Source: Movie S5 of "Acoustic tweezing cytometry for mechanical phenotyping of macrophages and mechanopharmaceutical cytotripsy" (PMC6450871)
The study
The authors attach gas-filled lipid microbubbles to integrins on mouse peritoneal macrophages through RGD peptide and push on the bubbles with ultrasound, to probe the mechanical properties of cells given different treatments. One treatment is loading with crystal-like drug inclusions (CLDIs) of the antibiotic clofazimine, isolated from spleens of drug-fed mice and taken up by the macrophages in culture.

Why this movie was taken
It is one of five matching movies (control, soluble clofazimine, polyethylene beads, fixed, CLDIs); this is the CLDI-loaded cell. Bright-field, single panel, no fluorescent marker. The blue arrow labelled MB points to the microbubble; the pink line outlines CLDIs. The probing protocol is a single 50 ms pulse (t = 0 to 50 ms; 1.25 MHz, 0.025 MPa) from a transducer tilted 45° to the horizontal. The camera recorded at 2000 frames/s; the printed clock runs from -0.05 s to 1 s, so the movie's frame spacing may differ and may not be even. A label gives the ultrasound (US) state. Scale bar 10 µm.

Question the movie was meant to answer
What do the microbubble and the cell do before, during and after the ultrasound pulse?

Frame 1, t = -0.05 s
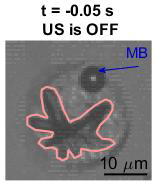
This is a mouse peritoneal macrophage that has taken up clofazimine crystals and carries a gas microbubble as a mechanical handle. RGD on the bubble's lipid shell binds integrins, which in other cells connect through adaptors such as talin and vinculin to the cortical actin network. A push on the bubble should therefore load the membrane, cortex and deeper cytoplasm together. Ultrasound drives a compressible gas bubble far more strongly than the cell, and the 45° beam gives the force a sideways component. How far and how fast the bubble moves, and whether it returns, will report local stiffness, viscous drag and any lasting yield.

With ultrasound off, the system is in its resting state, with only buoyancy and thermal or cellular forces acting on the bubble. The macrophage is rounded, roughly 25 µm across, and the bubble, about 6 µm wide, lies over its periphery, a few micrometres from the nearest inclusion. The outlined CLDIs branch across some 20 µm of the cell body. In macrophages these drug crystals are known to be held in membrane-bound, lysosome-derived compartments; here they could stiffen the cell by crowding the cytoplasm or by prompting cytoskeletal remodelling. One still frame cannot confirm the integrin bond; the bubble's response to the pulse will test it.

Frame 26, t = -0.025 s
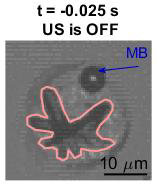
The macrophage and its bubble stay at mechanical rest, with ultrasound still off. Over these 25 ms the bubble holds its place and apparent size, and the cell margin and the dark crystals beneath the drawn outline do not measurably shift; the faint texture changes are compression flicker.

This is expected, because actin turnover, myosin contraction and organelle transport typically take seconds or longer to move structures by micrometres. The stillness therefore gives a clean zero for measuring displacement, but it does not prove the integrin bond. By my estimate, even an untethered bubble this size would diffuse less than 0.1 µm sideways in this time. Buoyancy would lift it about half a micrometre, mostly along the viewing axis, where it would be hard to see. Any clear sideways jump once the pulse starts can be credited to acoustic force rather than to drift or cell motility.

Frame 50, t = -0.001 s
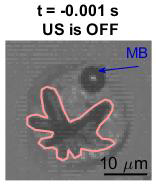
The macrophage and its bubble are still at mechanical rest one millisecond before the pulse. The bubble keeps its position, its size and its dark rim with a bright centre. The cell margin and crystals also show no shift beyond compression flicker, so the undisturbed baseline is now about 49 ms, nearly as long as the coming push.

The constant appearance of the bubble leans slightly towards a tether. By my estimate, a free bubble this size would have risen about a micrometre by now, although such a small change in focus could escape notice here. It could also simply be resting against a surface, so the integrin bond remains unproven. The cell shows no slow creep or active pulling at this resolution. A similar displacement during the next 50 ms would therefore be a response to ultrasound, not a continuing trend.

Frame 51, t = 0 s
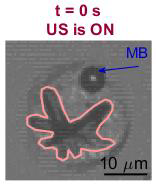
The ultrasound label has just switched on, but the macrophage and its bubble have not yet visibly responded. The bubble keeps its position, its width and its sharp rim, and the nearby crystals and cell margin also stay in place. This frame therefore serves as the zero-displacement reference for the push.

The stillness at onset should not be read as stiffness. A bubble this small has almost no inertia, so its motion should be set by acoustic force against drag and the resistance of any integrin-cortex link. That displacement still needs time to build, and this frame may include little or no sound exposure. Near 1.25 MHz a free bubble of about 6 µm would be close to resonance, so it is probably pulsating once the wave arrives. Each cycle lasts only 0.8 µs, far too fast for this camera, and the rim shows no blur from large pulsations. The next milliseconds will be the first real test of the tether.

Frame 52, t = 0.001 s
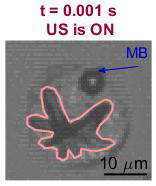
The acoustic force has begun to move the microbubble, the first mechanical response in this movie. Within 1 ms the bubble shifts about 0.7 µm towards the cell interior and the crystals, far more than the roughly 0.01 µm I would expect from diffusion and far too fast for actin or motor activity. Its bright centre also softens, which probably means the tilted beam is moving it in depth as well, although motion blur or compression could contribute.

Drag in water alone would take only about 40 pN at this speed. For slightly smaller bubbles at a similar pressure, the acoustic force has been estimated at about 20 nN (PMC10590420); even 1 nN would carry a free bubble well over 10 µm in this time. If the force here is of that order, the cell is resisting from the first millisecond.

The cortex probably already deforms: the outer part of the dark cell margin beside the bubble fades at once, as if that edge were moving inward or tilting out of focus. The crystals have not yet shifted measurably. Whether the bubble slows or keeps travelling will show how resistance builds.

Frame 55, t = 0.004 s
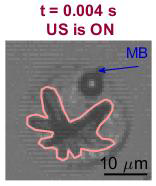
The bubble is now meeting more resistance: its fast initial jump has given way to a slower creep in the same direction, towards the crystals. It gains about 0.5 µm over these 3 ms, for a total near 1.2 µm, so its average speed has dropped roughly fourfold, to about 0.2 mm/s, while the ultrasound stays on.

If the acoustic force is steady, water drag at this speed accounts for only about 10 pN by my estimate, so nearly all of the load is probably carried by the cell. Quick yielding followed by creep fits a viscoelastic membrane-cortex layer, though a changing acoustic force or travel in depth could also slow the bubble. Because the push is directed inward, simple contact with the cell surface could resist it too, and the integrin bond remains unproven.

The cell edge beside the bubble is altered further, so the cortex is deforming with the bubble. The crystal arms have shifted by only about 0.1 µm, close to the limit of measurement, so the load is just beginning to reach the deeper cytoplasm. The bubble's bright centre has sharpened again, which weakens the earlier suggestion of a lasting move in depth.

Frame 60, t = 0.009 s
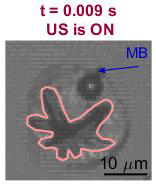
The macrophage is still giving way under the sustained push, and the bubble creeps inward without settling at a new balance point. It gains about 0.5 to 0.6 µm in these 5 ms, for a total near 1.8 µm. Its average speed, roughly 0.11 mm/s, is a little over half that of the preceding creep.

Slowing creep suggests a network that yields gradually, with viscous losses in membrane, cortex and fluid cytoplasm, or slippage of crosslinks and adhesions. Myosin and actin assembly are too slow to drive it. I cannot exclude a changing acoustic force or simple sliding along the cell surface.

The deformation now reaches the crystals. The two CLDI arms that flank the bubble's path have each shifted about 0.2 to 0.3 µm away from it, while the margin on the far side of the cell has not moved. The cell edge beside the bubble is also displaced inward by up to about 1 µm. The load is therefore spreading through cortex and cytoplasm and moving the inclusions, well before the bubble's rim, still 1.5 to 2 µm from the nearest arm in projection, could touch them.

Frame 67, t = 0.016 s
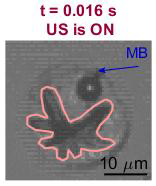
The macrophage is still yielding, but more slowly. The bubble creeps inward about 0.5 µm in 7 ms, for a total near 2.3 µm, so its average speed falls from about 0.11 to 0.07 mm/s.

From 1 to 16 ms, displacement grows roughly as time to the power 0.4. In other cells, beads pulled through integrins also creep by a weak power law (PMC8144563), often attributed to a crosslinked network relaxing over many timescales. Here the membrane-cortex layer and deeper cytoplasm probably do the same, although a weakening acoustic force could also slow the bubble.

The crystals are being carried along by this deformation. As the bubble advances obliquely towards the nearest arm, that arm has retreated about 0.35 µm, and the arm on the other side has moved about a quarter of a micrometre or more the opposite way. The fork is being splayed, as if the cytoplasm between its arms were pushed aside. Some of the apparent shift could be tilt in depth, because the beam also has a downward component. The inclusions yield with the cytoplasm, so they are not a rigid stop, but whether they add resistance is unknown.

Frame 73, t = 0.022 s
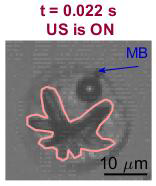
The macrophage's creep is still slowing under the continuing push, so cell resistance probably carries nearly all of the load. The bubble gains only about 0.3 µm in 6 ms, in small steps without a jump, bringing its total near 2.5 µm and its average speed down from 0.07 to about 0.04 mm/s. By my estimate, water drag at that speed is only 2 to 3 pN.

Extending the earlier power-law trend predicts about 0.3 µm here, so the result supports broad relaxation of the cell's network. It does not exclude a spring-and-dashpot-like approach to a plateau. The absence of a sudden lurch gives no sign of abrupt bond rupture, but sliding against the surface could also be smooth.

The crystal arms keep moving apart slowly, now roughly 0.3 to 0.4 µm from their resting places, while the fork where they join has shifted by only about 0.1 µm. The deformation therefore bends or pivots the cluster instead of pushing it bodily. Whether the bubble keeps creeping until 50 ms should help separate the two models; recoil afterwards would reveal stored elastic energy.

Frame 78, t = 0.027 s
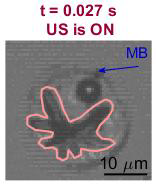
The macrophage is still yielding slightly about halfway through the pulse. The bubble creeps inward another 0.3 µm or so in 5 ms, for a total near 2.8 µm. Its average speed, roughly 0.05 mm/s, cannot be distinguished from the previous interval's 0.04 mm/s, so the cell has not clearly softened or broken loose.

The power-law trend predicts about 0.2 µm here. Continued slow relaxation of the cell's network therefore remains reasonable. Nearly all the gain comes before 25 ms, after which the bubble holds for 2 ms, but creep at this rate would cover only about 0.1 µm in that time, too little to call a plateau.

The two crystal arms keep spreading with the bubble, now about 0.4 µm from rest. The bubble's rim lies only about 1 µm from the nearest arm in projection, yet the arm gives way as the gap closes. The load is therefore reaching the inclusions, probably through the cytoplasm between them and the cortex, because their depths are unknown and contact is not shown. The yielding argues against a rigid brace but not against added resistance.

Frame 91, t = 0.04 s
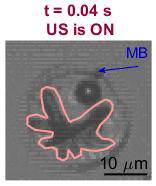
The macrophage's yielding has slowed further, although the ultrasound is still pushing. The bubble creeps inward about 0.4 µm in 13 ms, for a total near 3.2 µm. Its average speed has fallen to roughly 0.03 mm/s, where water drag would be only about 2 pN by my estimate. If the acoustic force is steady, the cell is carrying essentially all of it.

The power-law trend predicts about 0.5 µm here, so the shortfall is small and no plateau is established. A spring-like element in the membrane, cortex or cytoplasm may be starting to balance the push, but a fading acoustic force would look similar. Continued slowing also argues against free sliding.

The crystal arms are still being displaced, each now nearly half a micrometre from rest and on opposite sides of the bubble's path. The cell edge beside the bubble is set inward by about 1 µm, while the opposite margin has barely moved. Strain thus fades across the cell, yet still reaches the far arm, some 9 µm from the bubble's centre. The nearest arm retreats as the bubble approaches, so the inclusions move with the cell rather than blocking the bubble.

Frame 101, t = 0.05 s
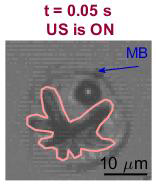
The macrophage is now holding the bubble close to balance as the 50 ms push ends. The bubble gains only about 0.1 µm in 10 ms, bringing its total inward displacement to about 3.3 µm.

The power-law trend predicts about 0.3 µm here and 0.8 µm since 27 ms, against roughly 0.5 µm observed. Creep is therefore decelerating faster than that trend, and an elastic jump followed by relaxation over about 20 ms describes the pulse better, though a full plateau is not reached. In stem cells given pulses of this length, bubble creep was likewise described with a spring and dashpot in parallel (PMC10590420). If the force is in the nanonewton range, the effective stiffness is of order 1 nN/µm, but it is not measured here and a weakening force remains possible.

The crystal arms are at their greatest displacement, roughly 0.5 µm and in opposite directions, while the base of the fork has moved only about 0.1 µm. The push has thus opened the cluster around the bubble's path. Once ultrasound stops, return of bubble and arms together would reveal stored elastic energy; staying put would suggest yield or slippage.

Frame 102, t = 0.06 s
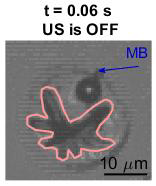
The macrophage has begun to give back stored elastic energy now that the ultrasound is off. The bubble reverses direction and moves about 0.5 µm outward in 10 ms, retracing roughly 15% of its 3.3 µm inward path. Its earlier slowing therefore was not simply contact with an inert barrier. A stretched integrin-cortex link could be pulling it back, or an indented cortex could be pushing it, so the bond is better supported but still unproven.

The crystal arms start back too, undoing about a quarter of their displacement. They move with the bubble after the sound has stopped, so they are part of the same strained cell body and were not simply pushed by the ultrasound itself. In macrophages these inclusions are described as elastic structures that bend and relax under force (PMC5811454), so they may store some of the energy themselves.

Recovery is small beside the first 0.7 µm jump in 1 ms. Internal friction in the cortex and cytoplasm probably slows recoil, while adhesion slippage or crosslink yielding may have made part of the displacement permanent. These frames do not show whether the recoil was steady or brief. Later frames should distinguish slow recovery from lasting yield.

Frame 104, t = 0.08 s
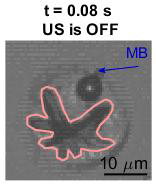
The macrophage is still releasing stored elastic energy, and slowly. The bubble moves outward by roughly another 0.5 µm in 20 ms, with motion in both halves of the interval. About 30% of its 3.3 µm displacement is now recovered, 30 ms after the ultrasound stopped.

This continued return shows that the recoil was not a brief rebound, and makes it too early to treat the remaining 2.3 µm or so as permanent. If recovery were exponential and eventually complete, its time constant would be roughly 80 ms. Water drag is probably too weak to explain that, so viscous membrane, cortex and cytoplasm likely retard the elastic parts of the cell. Buoyancy, about 1 pN by my estimate, could contribute if a sloping cell surface turns the bubble sideways, so a tether is favoured but unproven.

The crystal arms are closing back as well, and over a third of their shift is undone. Their return keeps pace with the bubble or runs slightly ahead of it, so the recoil involves the cell interior and not only the layer under the bubble.

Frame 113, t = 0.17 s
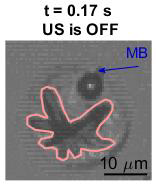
The macrophage keeps returning the bubble, but the recoil has slowed several-fold. The bubble creeps outward about 0.5 µm in 90 ms, in small steps with no lurch. Its average speed falls from roughly 25 to 6 µm/s, and about 45% of the 3.3 µm displacement is now recovered, 120 ms after the ultrasound stopped.

My 80 ms exponential with full recovery predicted nearly 80% by now, so that model no longer fits. A broad range of relaxation times could explain the slowdown, as some membrane-cortex links release strain quickly and others much later. Alternatively, recoil is approaching a new rest position because crosslinks, integrin bonds or cytoplasm yielded during the push.

This speed needs only about 0.3 pN against water drag by my estimate, so sideways-directed buoyancy could now contribute, and the tether remains unproven. The crystal arms have undone more than half of their shift, a larger share than the bubble has. The deeper cytoplasm around them may therefore be recovering more fully than the cell surface where the bubble sits, where slippage of adhesions is most likely.

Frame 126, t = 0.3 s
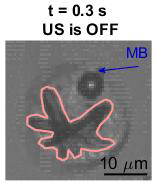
The macrophage is still recovering, but recoil is now very slow. The bubble moves outward only about 0.25 µm in 130 ms, in shifts too small to order reliably. Its average speed falls from about 6 to 2 µm/s, and roughly 53% of the 3.3 µm displacement is recovered, 250 ms after the ultrasound stopped.

The recovered fractions (about 15, 30, 45 and 53% after 10, 30, 120 and 250 ms) grow roughly with the logarithm of time. That favours a broad range of relaxation times in the cell, probably crosslinks and entanglements releasing strain at different rates. Yet a linear network with the earlier 0.4-power creep should, by my estimate, have recovered about 85% by now. The deficit suggests some yielding or integrin-bond slippage as well, although sideways buoyancy remains an alternative contributor to the motion.

Continued logarithmic recovery would reach about 70% near 1 s; an earlier halt would favour lasting yield. The crystal arm nearest the bubble is back within about 0.1 µm of its resting place, while the arm on the other side still sits about 0.2 µm away.

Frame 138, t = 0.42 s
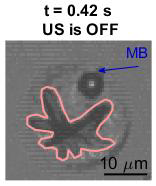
The macrophage has nearly finished its visible recovery, and any remaining recoil is close to the limit of measurement. The bubble moves outward by only about 0.2 µm in 120 ms, bringing the recovered share of its 3.3 µm displacement to roughly 60%. The logarithmic trend predicts about 0.15 µm, so slow strain release from the cell's network still fits. The test for lasting yield must wait for later frames.

Motion at this speed needs only about 0.1 pN against water drag, which a small sideways share of buoyancy could supply. Over the 0.47 s watched so far, however, I estimate that a free bubble this size would have risen about 9 µm. Its steady width and sharp rim show no such loss of focus, so the bubble is being retained. An integrin tether now looks more likely, unless the cell or another surface lies above it. The crystal arms show little further change, one close to its resting place and the other about 0.2 µm short of it.

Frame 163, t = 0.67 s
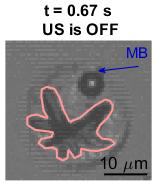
The macrophage is still recoiling, but only slightly over these 250 ms. The bubble moves outward by nearly 0.2 µm, just resolvable, at under 1 µm/s. Its recovered share reaches about 64%, and about 1.2 µm of the inward displacement remains.

The logarithmic trend predicts roughly 0.2 µm here, so slow strain release from a network with many relaxation times still fits and no halt has been reached. Part of the displacement may be permanent, from crosslinks or integrin bonds that slipped during the push, but this interval does not demand it. The slowing weakens sideways buoyancy as the driver: a steady share sustaining the preceding motion would have carried an unrestrained bubble about 0.4 µm.

By my estimate a free bubble would have risen about 14 µm by now, yet the rim stays sharp, which further favours retention by an integrin-cortex link. The crystal arms show no further measurable return, and the changing contrast at the cell margin is mostly compression flicker.

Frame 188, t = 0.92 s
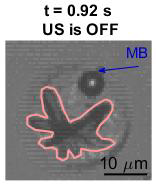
The macrophage is close to mechanical rest, holding the bubble about 1.1 µm inward of its starting point 0.87 s after the pulse. The bubble moves outward by about 0.1 µm over these 250 ms, near the limit of measurement, so recovery is now about 67%.

The logarithmic trend predicts about 0.3 µm for the last half second, and 0.25 to 0.3 µm is seen, so its forecast of 70% near 1 s remains close. Very slow strain release therefore describes the recovery well. A final plateau, left by crosslinks or integrin bonds that slipped during the push, would fit about equally well at this precision. Active actin remodelling could reset the cortex later, since it typically needs seconds or longer.

The bubble's steady width and rim give no sign of gas loss or escape, which continues to favour an integrin tether. The crystal arms hold their positions, one nearly back at rest and the other about 0.2 µm away; whether the inclusions stiffen the cell can only be judged against other cells.

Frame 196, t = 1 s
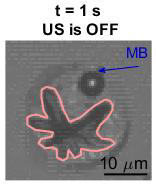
The macrophage ends the recording close to mechanical rest, with the bubble held about 1.1 µm inward of its starting point. The bubble and crystals show no measurable shift in these 80 ms. This adds little by itself, because logarithmic recovery would predict only about 0.03 µm here. Overall recovery is near 67%, close to the forecast 70%, so continuing slow recovery and some lasting yield both remain possible.

Across the movie, the bubble is still before the pulse, moves about 3.3 µm inward during it in a fast jump and slowing creep, then partly recoils over hundreds of milliseconds. That is viscoelastic behaviour of cortex and cytoplasm together: the cell edge beside the bubble shifts inward by about 1 µm, the crystal arms on either side of its path are pushed apart by roughly 0.5 µm each, and both largely return. The crystals therefore move with the cell and do not act as a rigid stop. Retention of the bubble supports an integrin tether without proving it. Any stiffening by CLDIs must be judged against control cells under comparable force.

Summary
The macrophage behaves as a viscoelastic solid with internal friction. RGD on the bubble is meant to grip integrins, which in other cells connect to cortical actin, so pushing the bubble should load the membrane and cortex. The bubble is still from -0.05 s to the start of the pulse at 0 s. It then jumps about 0.7 µm inward within 1 ms, reaches 1.2 µm by 4 ms and creeps ever more slowly to about 3.3 µm by 50 ms. The cell deforms with it. The cell edge beside the bubble changes at once and shifts inward by about 1 µm, while the CLDI arms on either side of the bubble's path spread more gradually, to roughly 0.5 µm each, and the opposite cell margin barely moves.

Once ultrasound stops, bubble and crystal arms move back together, so elastic energy had been stored. The bubble recovers about 15% of its displacement by 0.06 s, 45% by 0.17 s and 67% by 1 s, leaving about 1.1 µm. Slow relaxation of actin crosslinks and cytoplasm, perhaps with some slippage, probably explains this.

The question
The bubble rests before the pulse (-0.05 to 0 s), moves about 3.3 µm inward during it (0.001 to 0.05 s), and returns by about 2.2 µm afterwards, quickly at first and still slightly after 0.42 s. The cell is at rest before the pulse, is dented beside the bubble with its crystal fork splayed during it, and largely regains its form afterwards; one crystal arm is still about 0.2 µm off at 1 s. The integrin bond is supported by the recoil and by retention of the bubble, but is not proven. Whether CLDIs stiffen cells cannot be judged here. In the matching movies I measure smaller peak displacements, about 1.0 µm in the control, 0.9 with beads, 0.7 with soluble drug and 0.4 in the fixed cell. This single CLDI cell thus shows no sign of being stiffer, but its bubble is larger than the control's and the force on each is unknown.

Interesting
First, the crystal arms move apart as the bubble advances, although its rim stays about 1 µm from the nearest arm in projection. The cytoplasm may transmit the push, or the cluster may bend, as CLDIs are described as elastic (PMC5811454). I am confident of the movement, which tracks the bubble and has no counterpart in the fixed cell, but less sure of its exact size, because tilt in depth could mimic part of it. Imaging depth and labelled actin during the push, with and without latrunculin, would help.

Second, recovery slows roughly with the logarithm of time and leaves about a third of the displacement, whereas the nearer crystal arm returns almost fully. Slippage at the bubble's attachment or very slow network relaxation could explain this. I am fairly sure of the shape and unsure of lasting yield. Recording for a minute and repeating the pulse would separate them.

Third, the bubble returns close to its inward path, as an elastic link or indented cortex would cause. Forces estimated for similar bubbles are nanonewtons (PMC10590420), enough to carry a free bubble tens of micrometres in a millisecond, so the cell resists from the start. I am fairly sure of the path and less sure of a tether. Blocking integrins with soluble RGD, or using bubbles without RGD, would test it.

